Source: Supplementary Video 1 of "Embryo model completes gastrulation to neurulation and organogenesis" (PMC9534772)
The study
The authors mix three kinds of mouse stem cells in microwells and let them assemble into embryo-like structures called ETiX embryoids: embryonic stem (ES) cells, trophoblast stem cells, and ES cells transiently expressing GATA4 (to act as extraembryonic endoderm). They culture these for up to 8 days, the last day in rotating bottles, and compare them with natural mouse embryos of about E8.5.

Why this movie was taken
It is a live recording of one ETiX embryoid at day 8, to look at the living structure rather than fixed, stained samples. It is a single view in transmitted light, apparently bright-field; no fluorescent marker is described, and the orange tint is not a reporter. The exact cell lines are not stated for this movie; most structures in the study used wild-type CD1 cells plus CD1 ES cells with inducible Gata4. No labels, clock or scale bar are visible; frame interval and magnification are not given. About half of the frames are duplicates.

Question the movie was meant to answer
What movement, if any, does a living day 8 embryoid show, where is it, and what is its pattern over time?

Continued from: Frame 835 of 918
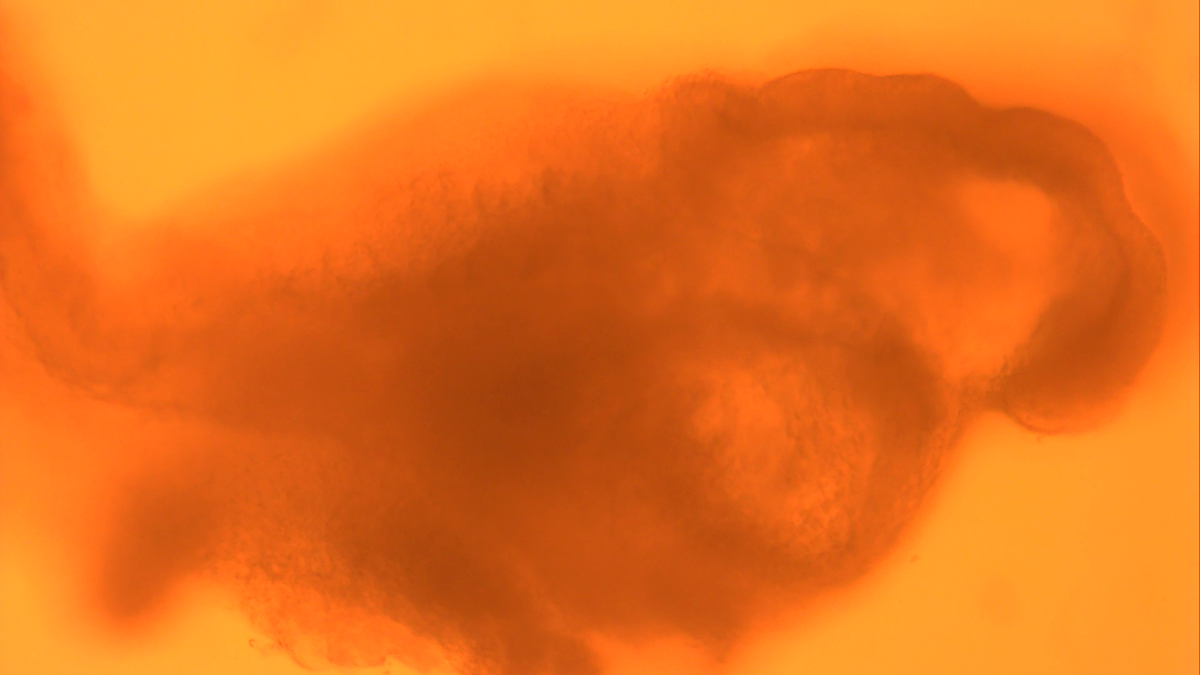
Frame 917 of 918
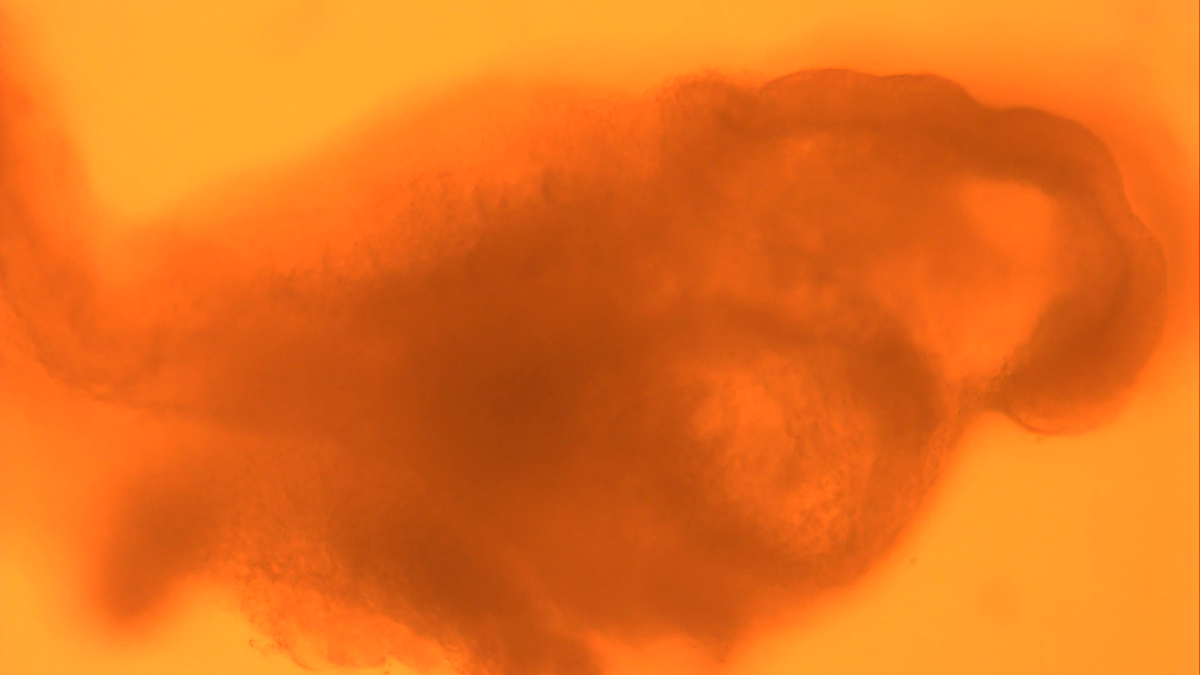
The early myocardium probably goes through one more beat before the recording ends, and this one comes late. The granular lining of the presumed heart chamber stays at rest through frame 883. It starts to move by 885, is most displaced with the dark central patch near 889 to 893, is about halfway back by 896, and has settled by 909 to 917. The start comes about 67 frames after the previous one, the longest interval of the recording, yet the beat has its usual duration and bulges the outer wall by its usual amount.

A longer rest with an unchanged beat would suit a pacemaker that took longer to reach threshold, while the shortening and calcium clearance of the cardiomyocytes stayed the same. One late beat is not enough to show slowing.

The head and trunk show no movement of their own, so the movie supports a local, repeating, heart-like movement. Without markers or a clock, cardiac identity, rate in real time and pumping remain unproven.

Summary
The day 8 embryoid contains one spontaneously active region, probably early myocardium. Its cardiomyocytes would fire together, shorten as calcium enters, relax as calcium is cleared, then rest. The presumed heart chamber lies beneath the head fold-like epithelium. Fifteen times its granular lining shifts, a dark central patch strengthens and the border of its pale interior lets more light through; then all return. The peaks fall near frames 49, 107, 167, 227, 283, 345, 405, 467, 527, 585, 643, 703, 765, 825 and 891. Each beat moves out in about four frames, lasts about ten frames at half height (a sixth of the cycle), then fades over some twenty frames. Between beats the lining is at rest, so no faster rhythm is hidden. The faint settling in the first twenty frames has the same pattern as the tail of later beats, so a beat probably ended just before the recording. Frames 1, 237 and 917 show nearly the same resting form, so the tissue recovers without visible remodelling.

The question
The movie answers most of it. It shows a local, reversible, rhythmic movement in the chamber beneath the head. Beats start 60 frames apart on average (58 to 67) with no loss of strength. Frame 49 against frame 37 shows the displaced state; frames 41-61 and 883-909 show departure and return. The outer wall on the side away from the head bulges outward by about 1% of the chamber's width at every beat. Head and trunk follow by less than a pixel, the head slightly after the chamber, so they are probably tugged passively. Position and rhythm make a beating heart the best explanation, and independent accounts place a beating heart beneath the brain region of day 8 embryoids (PMC9833437), but no marker proves identity here. The brief displaced phase is probably contraction. If the file plays in real time at 30 frames per second, which is not stated, the rate would be about 30 beats per minute, like the earliest contractions of natural mouse embryos (PMC5059139). Pumping remains unanswered.

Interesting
First, the border all round the pale interior brightens during each beat while the centre darkens and the outer wall bulges. An inner myocardial tube may be thickening, moving or displacing fluid inside a thin pericardial covering. I am sure of the changes and unsure of their cause. Light-sheet imaging with myocardial and membrane reporters would test it.

Second, the intervals are steady but not identical: most are 58 to 62 frames, but one is 65 and the last 67, while the beats keep the same duration. An immature pacemaker could vary this way. Without timestamps, uneven frame capture remains possible, so confidence is moderate. Longer timestamped recordings with calcium imaging, with and without If-channel (HCN) block, would test it.

Third, the chamber does not move quite as one. On average the centre reaches its half-way point about one frame before the trunk-side border, and recovers nearly two frames earlier. This could mean conduction across the tissue, or passive pulling of the border by the contracting centre. The lag is near the sampling limit, so I am moderately sure of it and not of its cause. High-speed voltage or calcium mapping, with gap-junction block, would separate active conduction from passive movement.

